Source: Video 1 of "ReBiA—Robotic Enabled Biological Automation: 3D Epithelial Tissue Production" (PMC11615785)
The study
The authors build a dual-arm robot system that automates the production of human tissue models, including reconstructed epidermis and airway epithelium, and compare the models with manually made ones. Airway epithelial cells and fibroblasts are isolated from airway tissue of adult human donors (18–72 years).

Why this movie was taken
During airway cell isolation, tiny parts of the tissue samples were put on a glass carrier and checked under a light microscope, to judge whether the sample was suitable for building airway tissue models. The movie shows isolated airway epithelial cells on a glass slide. It is a single greyscale light-microscopy view; no stain, fluorescent marker or drug treatment is mentioned. The donor is not given. The file has 1000 frames. Frame interval, real duration and scale are not stated; a high-speed camera is mentioned only for Video 2, so its use here is unsure. No clock or scale bar is visible in the frames checked.

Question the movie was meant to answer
Is there ciliary activity on the isolated cells, and if so, on which ones?

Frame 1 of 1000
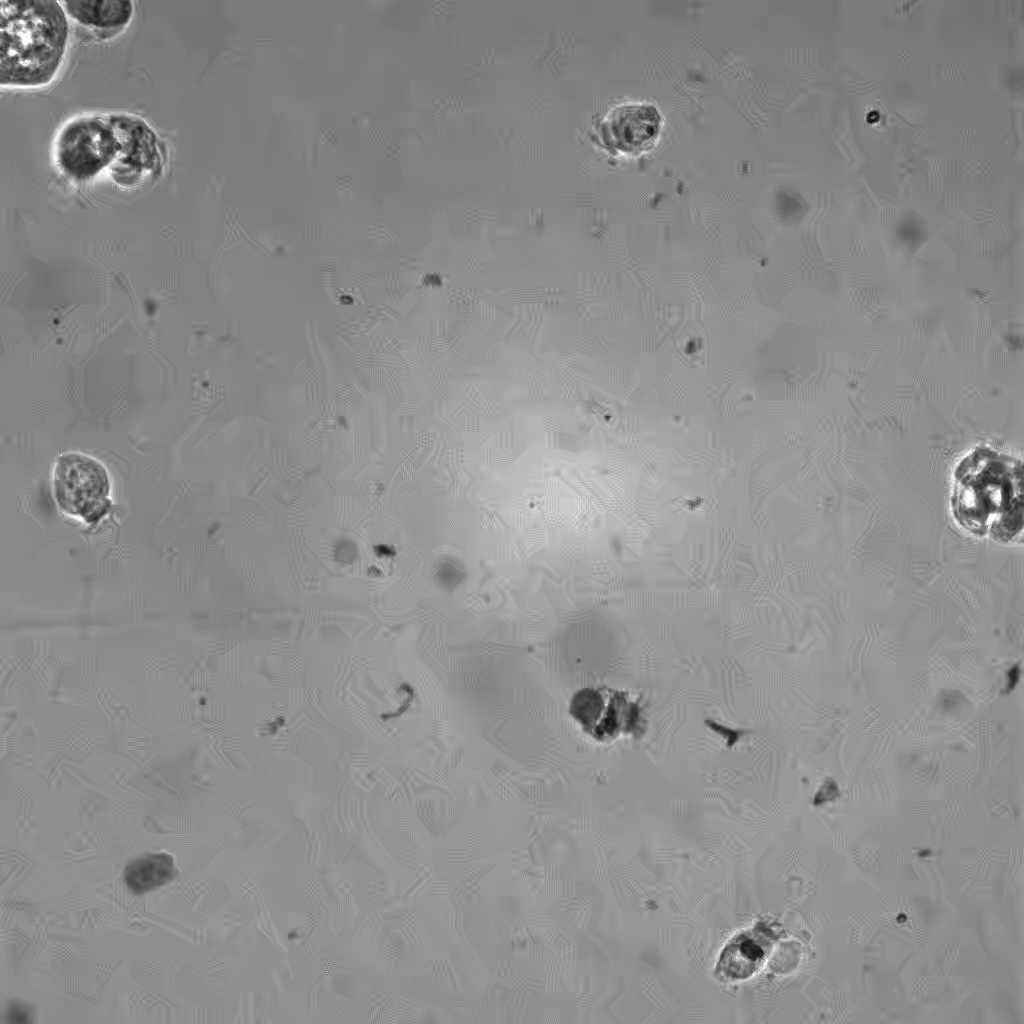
These are human airway epithelial cells freed from donor tissue. In the intact airway, basal cells anchor the epithelium and renew it, secretory cells supply mucus, and multiciliated cells move that mucus. Each multiciliated cell typically carries a couple of hundred motile cilia on its apical face. In each cilium, dynein arms burn ATP to slide the microtubule doublets of the 9+2 axoneme past each other, and the axoneme turns that sliding into bending, usually around ten times a second near body temperature. A detached cell can keep beating while its membrane, ATP supply and basal bodies stay intact, so beating here would show that living, differentiated cells survived isolation.

Isolation has broken the sheet into single cells and small clusters among fragments, and the cells have largely rounded up, as expected once junctions and matrix attachments are lost. Some seem to have kept their polarity: the oval cell below the paired cells has a tuft at one pole, and the upper cell near the midline and the outer member of the pair have one-sided fringes. These are probably ciliated apical surfaces, though torn membrane or adhering mucus could look similar. Several other cells show no clear fringe and could be basal, secretory or damaged. A single frame cannot show beating; the test is whether these fringes move repeatedly while the cell bodies stay comparatively still.

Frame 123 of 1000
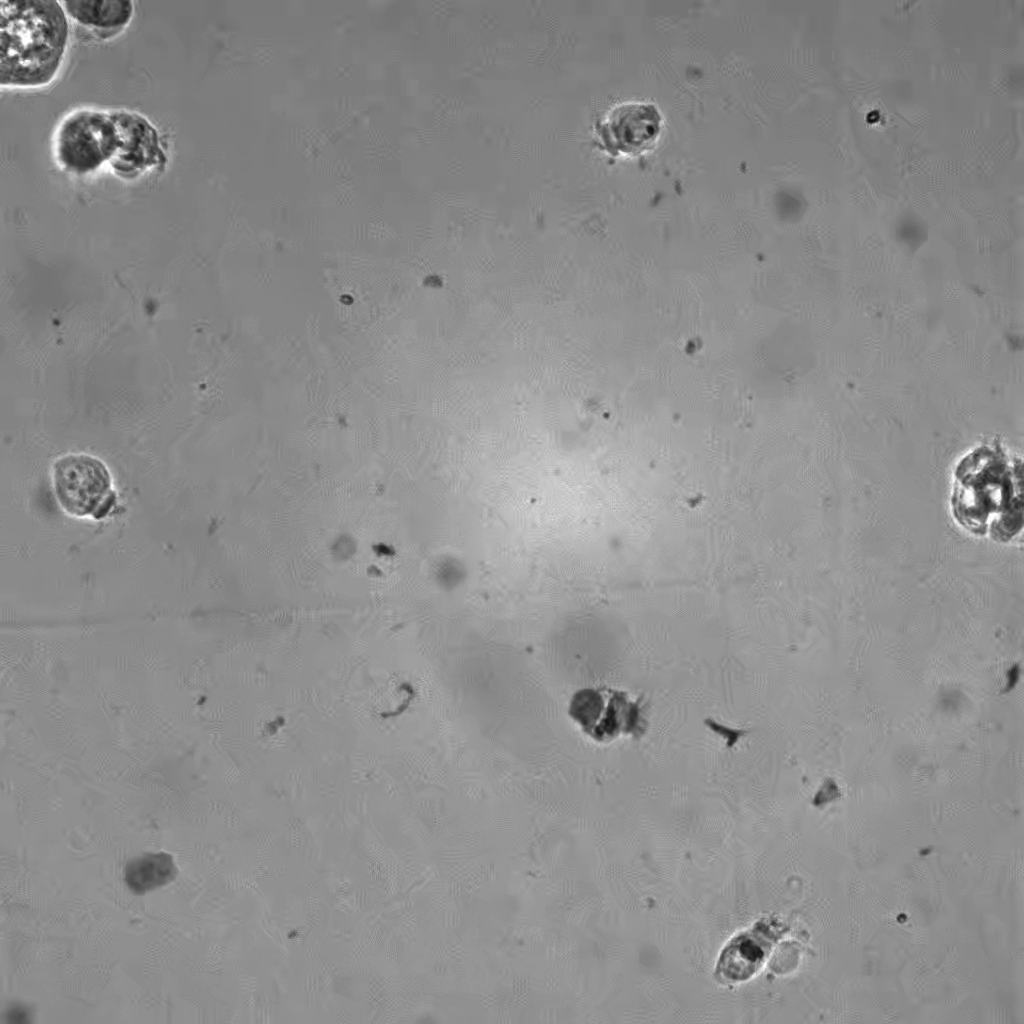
At least three cells are driving live cilia. The oval cell's tuft swings through about one and a half cycles, each lasting roughly 74 frames, between spread wisps and a tighter brush, while nearby debris holds still. Drift or stage movement would have carried everything together, so dynein-driven bending of axonemes is the better explanation. The dark band that is now clearer at the base of the tuft may be the apical cytoplasm, where basal bodies anchor the cilia. The body turns about 15° with its centre almost in place.

Both partners of the pair are active. Faint, out-of-focus wisps on the inner cell's side facing the oval cell flicker about every 23 frames, some five times here. That is too regular for trailing mucus, so the inner cell is very probably ciliated. The outer cell's free edge changes shape more slowly. With no tissue to hold it, the inner cell creeps away from its own wisps, as ciliary thrust would push it, though local flow remains possible. The upper midline cell's fringe swings out and back on a nearly still body, so it probably beats too. Without a clock these rhythms cannot be given per second.

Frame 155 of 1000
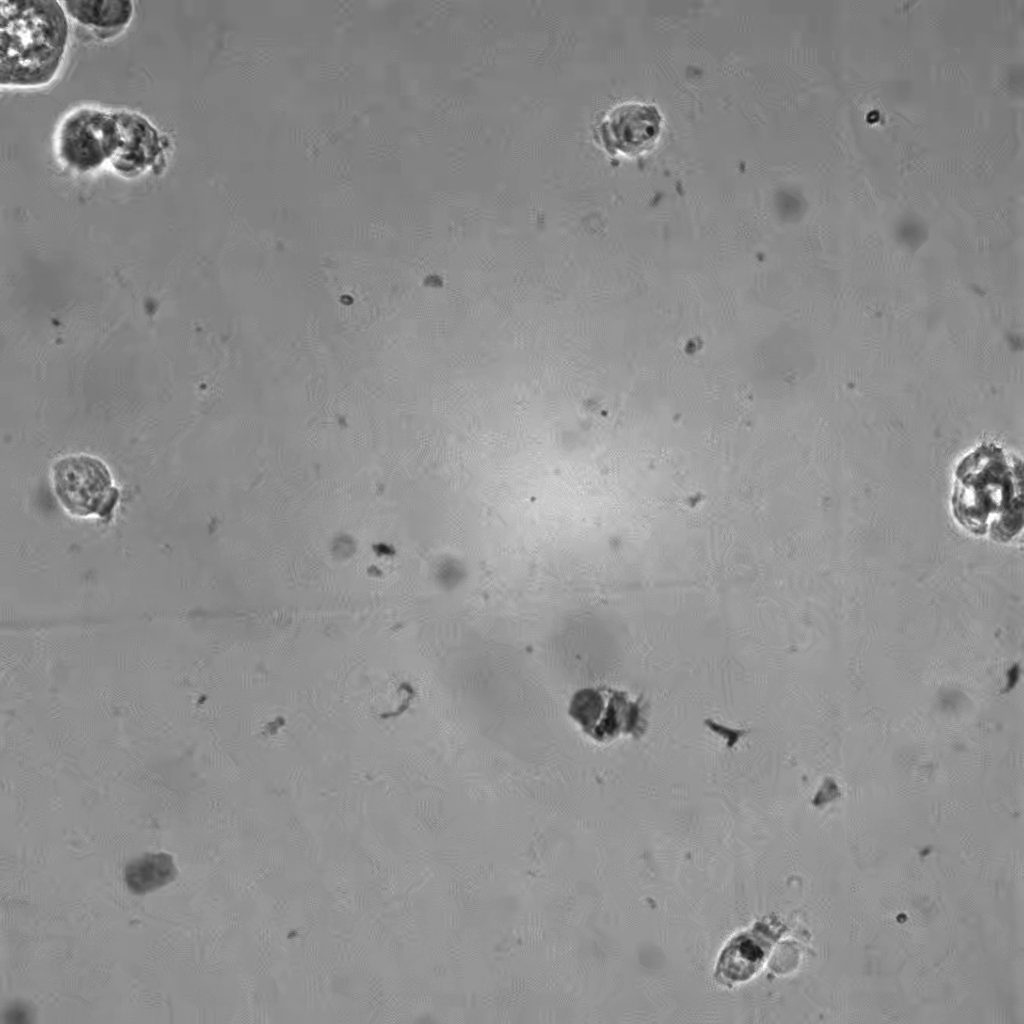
The oval cell and both partners of the pair are still beating, with no sign of running down. The oval cell's tuft passes through about half a beat, from spread wisps to a compact brush, while its body and the nearby debris hold still. Continued bending needs ATP, so these cells probably still have a working energy supply.

In the pair, the outer cell's free edge goes from fairly smooth to tufted. The faint wisps on the inner cell's side facing the oval cell stay in the same place but keep their quick rhythm, about one flicker every 23 frames. A fixed base with a regular rhythm fits anchored cilia better than mucus. The inner cell shifts slightly, again away from these wisps, while its partner stays almost in place, perhaps because contact with the glass or the neighbouring cell resists ciliary thrust. The upper midline cell's fringe reverses its swing and starts back. The dark cluster and the large neighbouring cell show no motion.

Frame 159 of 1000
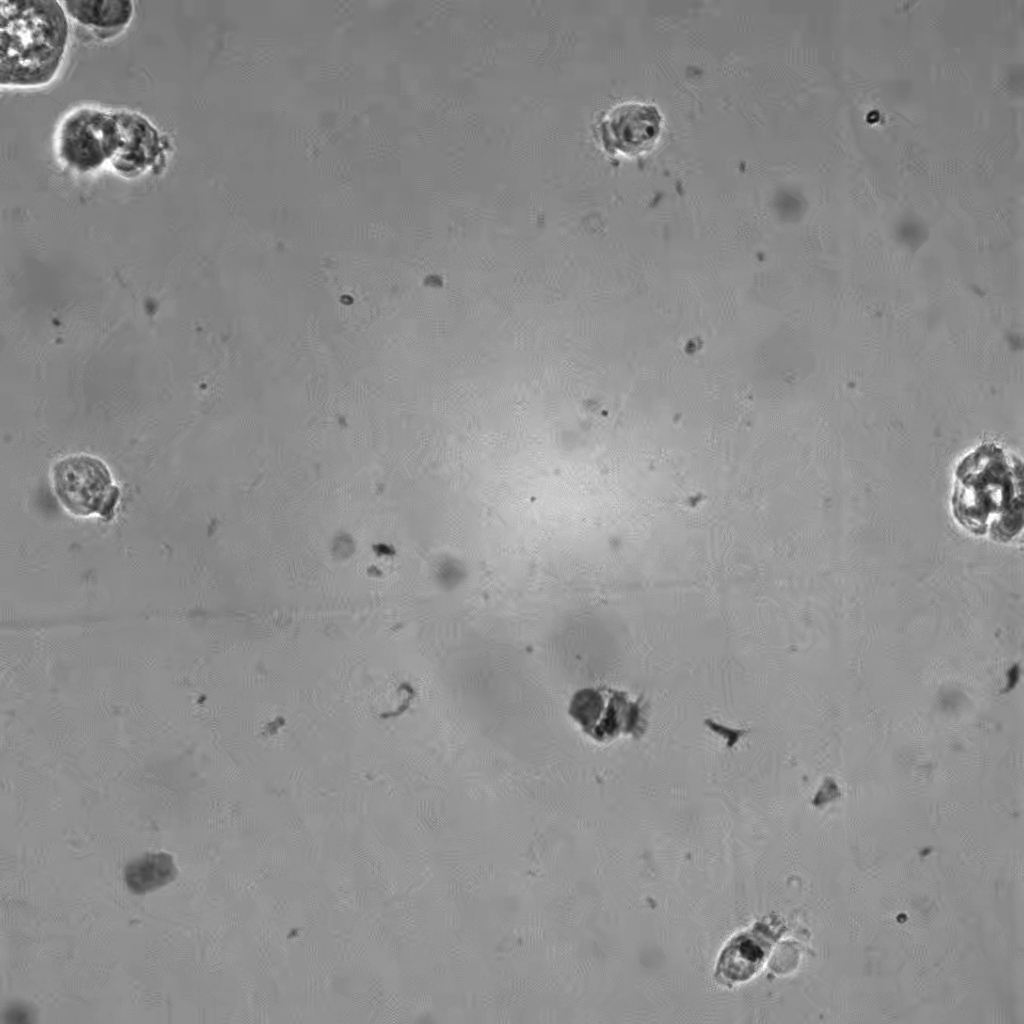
The outer cell of the pair is probably still bending its cilia. Over these few frames its tufted free edge changes outline slightly, while both cell bodies and the boundary between them stay in register. Rocking of the whole pair therefore cannot explain this change, although it may have contributed earlier. The change is small enough that compression could account for part of it, and it does not show a complete beat. The oval cell's tuft also changes subtly on a still body, consistent with the beating inferred earlier.

The list of likely ciliated cells should also include the dark cluster near the branched fragment. Its outer cell carries a row of fine, hair-like projections above a dark band, the arrangement expected of cilia on an apical surface. These projections differ only faintly between frames, so the cell probably has cilia, but whether they are beating remains open. The remaining cells show no clear motion.

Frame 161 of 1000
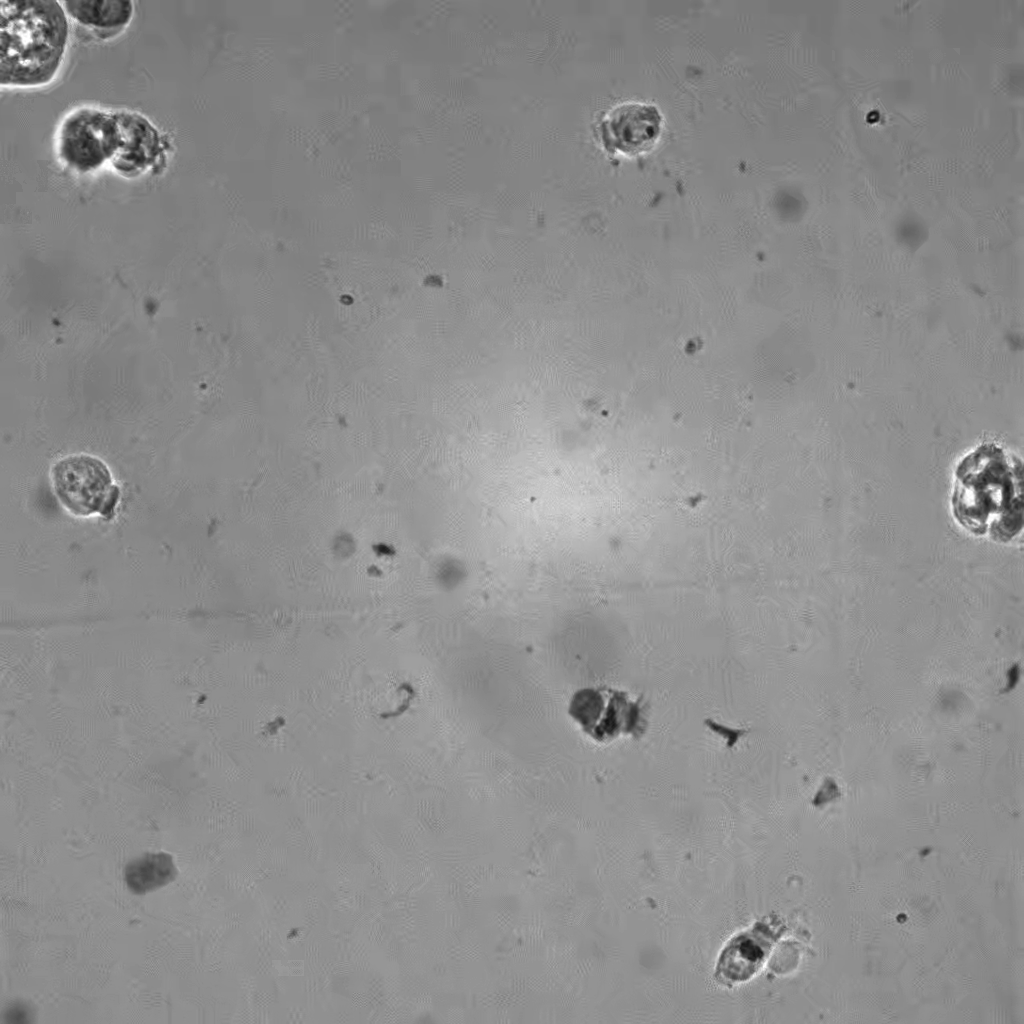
No cell visibly moves over these two frames. The dark cluster's outer cell keeps its projections in nearly the same arrangement, so its cilia, if that is what they are, show no resolvable stroke here. This does not show that they have stopped: the interval may cover only a small part of a beat, and some frames are probably repeats. Stalled cilia, from ATP loss or damage during isolation, remain possible for this cell.

The paired cells hold their outlines and shared boundary. The outer cell's lower margin looks slightly more streaked, but the empty background changes texture by a similar amount, so compression explains this as well as ciliary bending does. The small edge change noted at frame 159 is therefore weak evidence by itself; the case for beating in the pair and the oval cell rests on the larger, reversible changes seen earlier.

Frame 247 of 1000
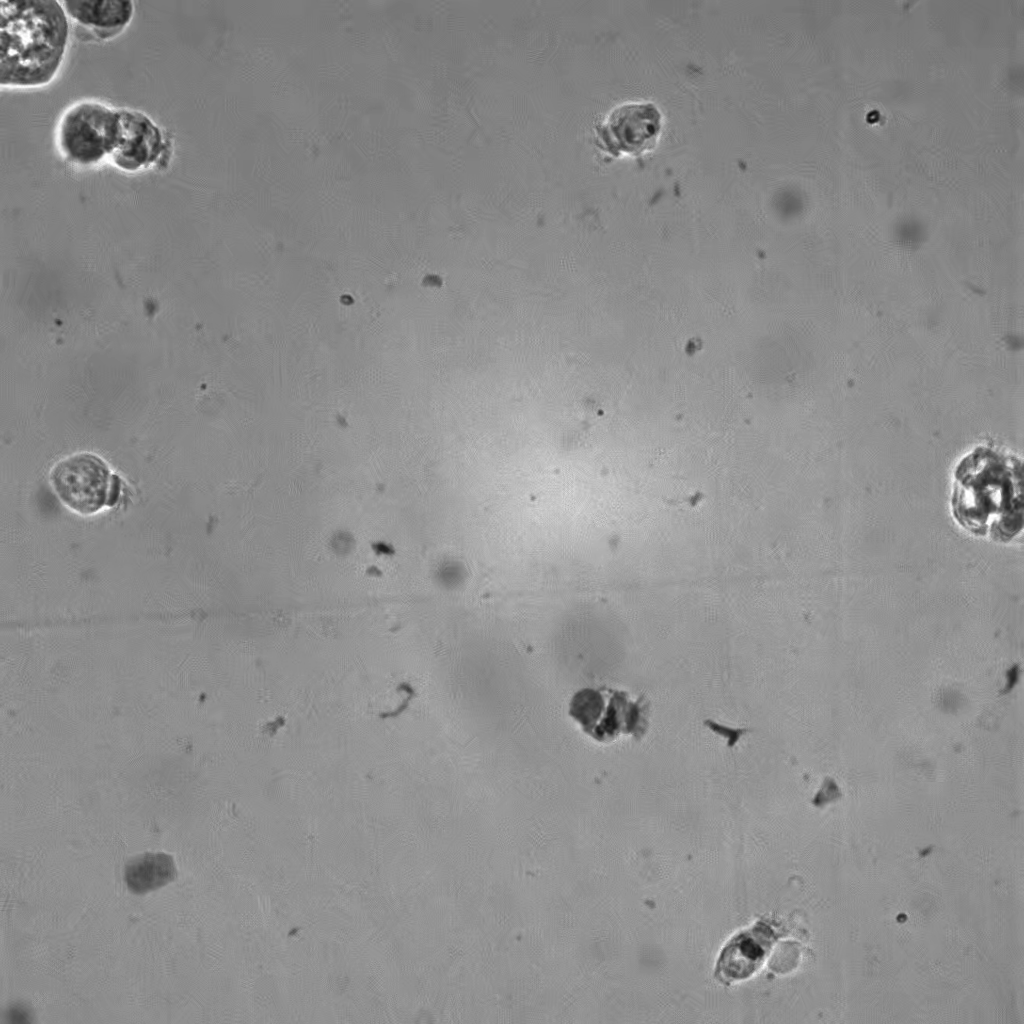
The cells are still beating, and the upper midline cell now joins the stronger candidates. Its fringe swings out and most of the way back on a body that barely moves, ending as distinct wisps reaching farther along one side. Bending cilia explain this better than a torn membrane edge or a tilt.

The oval cell's tuft runs through a little more than one beat, between a compact brush and spread wisps, while the band at its base swings about 25° with the pole carrying it. The cell is therefore turning, probably under the reaction force of its own cilia.

The pair creeps away from the oval cell while the large neighbouring cell and a nearby speck stay fixed, so stage drift is unlikely. The inner cell moves somewhat farther than its partner, and its wisps keep flickering about every 23 frames. Its own cilia, the outer cell's still-changing tuft, or both may therefore supply the push, though local flow remains possible. The dark cluster's cilia-like projections still show no clear stroke.

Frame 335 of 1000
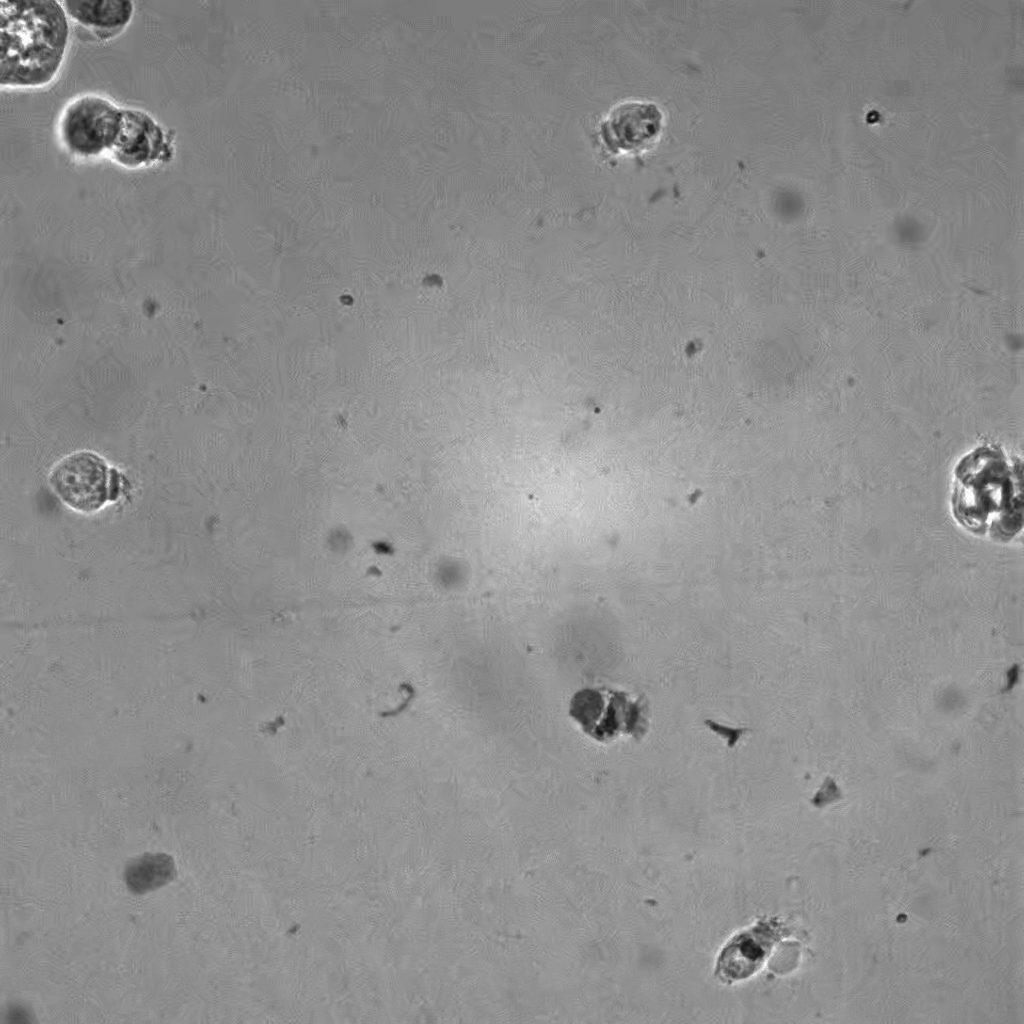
The inner cell is swinging round its partner, and its own cilia are probably helping. It moves farther than the outer cell does, while the large neighbour and nearby specks stay in place. The outer cell's tuft keeps facing much the same way, so the two are not simply turning as one rigid body. The wisps and rim on the inner cell's free side beat strongly about every 23 frames, and its whole body trembles faintly in the same rhythm, as recoil from its own cilia would make it. Its dark and light contents also look rearranged, which suggests that it is rolling. The outer cell's tuft works more slowly, about one cycle here. A pale line inside that cell now sets off a darker cap beneath the tuft, perhaps apical cytoplasm turning into clearer view.

The oval cell's tuft keeps redirecting and regrouping on a nearly still body, ending short and compact. The upper midline cell's fringe also changes, now with shorter wisps, and a speck beside it shifts to and fro, as cilia or the flow they make would move it. The dark cluster still shows no clear stroke.

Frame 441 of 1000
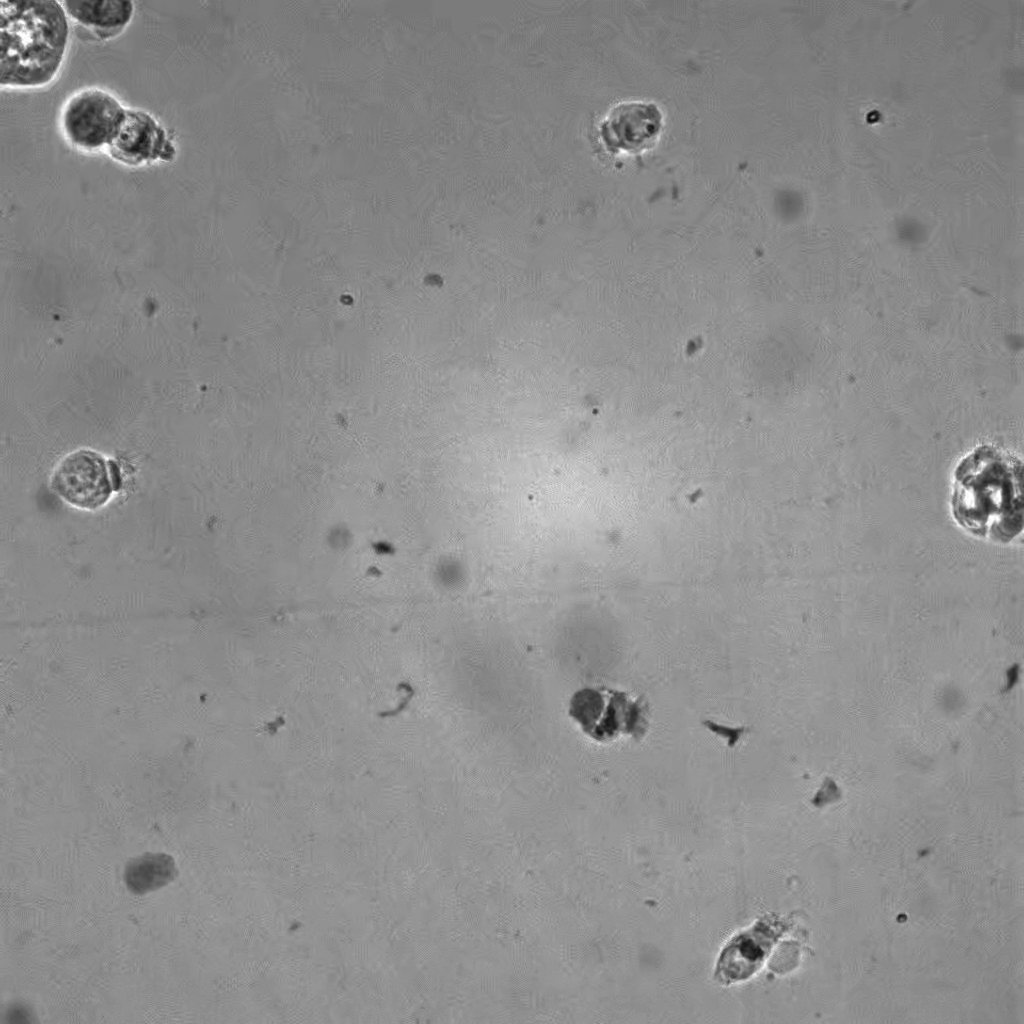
The inner cell keeps rolling round its partner, driven at least partly by its own cilia. It swings gradually past the large, stationary neighbour while the tufted outer cell stays nearly in place and keeps its tuft facing much the same way, so the line joining the two steepens. The inner cell's free side goes on beating about every 23 frames, though no sharp fringe is in focus, and its contents look different again, as a rolling cell's would. The pale layer on that side has narrowed to an even rim, so its cilia are probably turned out of the focal plane. Local flow may still contribute to the movement.

The oval cell's tuft alternates between gathered and fanned-out wisps through a little more than one beat, ending spread, while its dark apical band remains attached to a slightly pivoting body. Continued redirection from one pole fits sustained axonemal beating.

The elongated cell beside the pale sphere becomes a candidate: its one-sided fringe changes slowly from a darker clump to finer wisps while its body barely moves. Adhering mucus could look similar. The dark cluster still shows no clear stroke.

